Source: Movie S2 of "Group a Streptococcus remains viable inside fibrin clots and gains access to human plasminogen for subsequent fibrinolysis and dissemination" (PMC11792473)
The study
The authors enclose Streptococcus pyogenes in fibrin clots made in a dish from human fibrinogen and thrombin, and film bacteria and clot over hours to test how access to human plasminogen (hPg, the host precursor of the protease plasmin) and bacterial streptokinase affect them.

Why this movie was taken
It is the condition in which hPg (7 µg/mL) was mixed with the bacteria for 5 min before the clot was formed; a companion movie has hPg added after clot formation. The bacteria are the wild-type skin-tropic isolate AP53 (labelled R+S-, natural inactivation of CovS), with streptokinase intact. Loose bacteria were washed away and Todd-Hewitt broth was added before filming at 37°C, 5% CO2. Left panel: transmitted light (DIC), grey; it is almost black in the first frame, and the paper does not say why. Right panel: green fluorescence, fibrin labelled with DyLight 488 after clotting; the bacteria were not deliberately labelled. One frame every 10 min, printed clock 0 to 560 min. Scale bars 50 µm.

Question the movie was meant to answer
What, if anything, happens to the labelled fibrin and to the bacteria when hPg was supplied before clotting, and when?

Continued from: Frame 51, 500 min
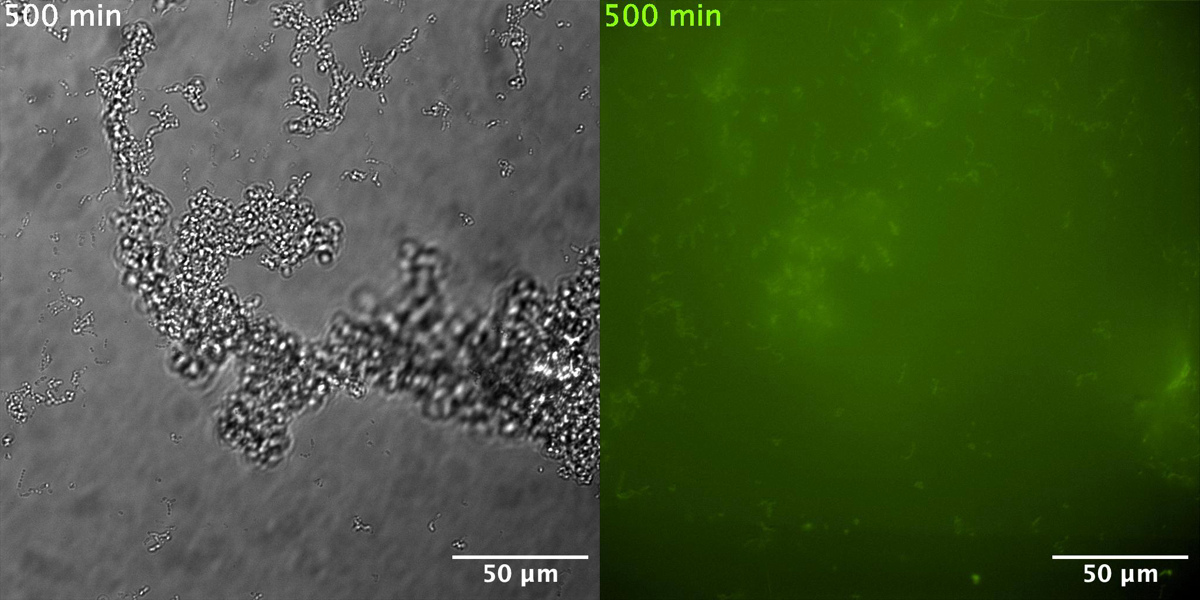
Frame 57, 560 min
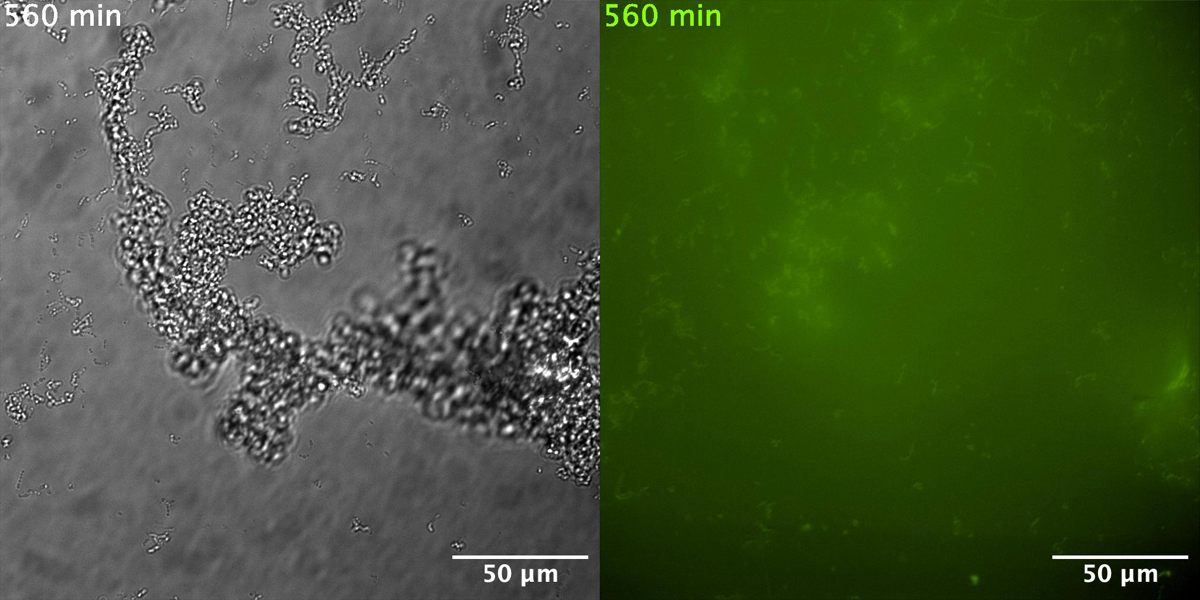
The clot and its streptococci end the movie on the same plateau, with no visible lysis, growth or dispersal from 500 to 560 min. The leftover fibrin streak by the refractile clump holds its shape and brightness, the bacterial cords keep every junction, and the sparse chains gain no cells.

Over the whole movie, fibrin formed with plasminogen already present held still until about 170 min, then began to slide, lost fibrin from about 200 min and was nearly gone by 290 min. A long delay, loosening and then fast collapse fits slow build-up of plasmin and then self-reinforcing cleavage, probably started by streptokinase. This movie alone cannot show that either protein is required, or that premixing changed the timing; that needs the companion movie and controls lacking plasminogen or streptokinase.

Most bacteria were regrouped rather than set free, with only small clusters and short chains left on the floor or seen loose. Clumps that stay intact for about 270 min after their scaffold vanished are probably held by cell-to-cell adhesion, though unlabelled or very thin fibrin could contribute.

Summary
Fibrin is the scaffold here, and the streptococci trapped in it can turn it into a substrate. Streptokinase activates plasminogen, and the resulting plasmin cuts fibrin. From other work, AP53 also holds plasminogen on its surface protein PAM. The movie shows fibrin and bacteria but none of these enzymes.

The clot view at 0-30 min was stable, but it shares no structure with later frames, so 40 min is the baseline. From 40 to about 160 min the clot held still, although diffuse fluorescence rose from about 80-90 min and faster after 150 min. Bacteria at the clot's border began to slide together at about 170 min, before any visible thinning, and moved about 5-7 µm per 10 min from 190 min on. Fluorescence peaked near 190 min and then fell, most fibrin vanished by 250 min, and the last dense remnant had faded by 290 min. This sequence fits load-bearing fibres failing first, then plasmin exposing more of its own binding sites. As their scaffold failed, most streptococci were pulled into cords and clumps, which stayed intact to 560 min without visible growth; a few clusters and chains were left on the floor or came loose.

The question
With plasminogen supplied before clotting, the labelled fibrin stood for nearly three hours, loosened at about 170 min, then was almost completely lost between about 200 and 290 min, leaving a weak streak. The bacteria mostly regrouped and stayed clumped, with no mass dispersal or clear growth. What happened, and when, is clear, with stationary cells on the floor arguing against a simple focus or exposure change. The first cutting of fibrin is less certain, because saturation hides early loss. The companion movies help with cause. A wild-type clot without the premix label, presumably the one given plasminogen later, collapsed at about 300-330 min and kept a thick strand. With streptokinase-deficient bacteria plus plasminogen, the network stood almost unchanged over the 420-600 min shown. In earlier work with the same strain, wild-type bacteria with plasminogen dissolved a clot rapidly from about 2 h, and mutants lacking streptokinase did not (PMC8230121). Streptokinase is therefore very probably required here. Earlier lysis with premixing is suggested by one field per condition, with differing bacterial density, and needs replicates.

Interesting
1. Streptococci condense while fibrin fails, and most stay clumped for about 270 min afterwards. Recoiling fibres may gather them, and cell-to-cell adhesion may then hold them, so lysis frees only a few cells in this field. The regrouping is certain; the mechanism is moderately likely. Bacteria lacking streptokinase also lie grouped along standing fibrin bundles in their companion movie, so some grouping may come from clot structure alone. Test by tracking beads in the clot, staining residual fibrin, and comparing adhesion mutants or added plasmin.

2. Sparse chains gain no visible cells in over eight and a half hours of observation. A companion movie of wild-type bacteria in standing fibrin also shows almost no gain over 10 h, so clot loss is unlikely to be the cause. They may be arrested or damaged by light, handling or local conditions. I am fairly sure growth is absent in this focal plane, but not why. Test with viability stains, unilluminated and unlabelled fields, and colony counts.

3. Short fluorescent marks match isolated chains and outlast the clot. Bacteria may keep a coat of fibrin(ogen) fragments, perhaps shielding them from host defences, or simply bind dye. In AP53, fibrinogen is reported to attach through the PAM-plasminogen complex rather than to PAM itself (PMC8230121), so the plasminogen premix could favour such a coat. The match is good, the identity uncertain. Test with dye-only controls, fibrin-specific antibody, and bacteria lacking PAM or given no plasminogen.

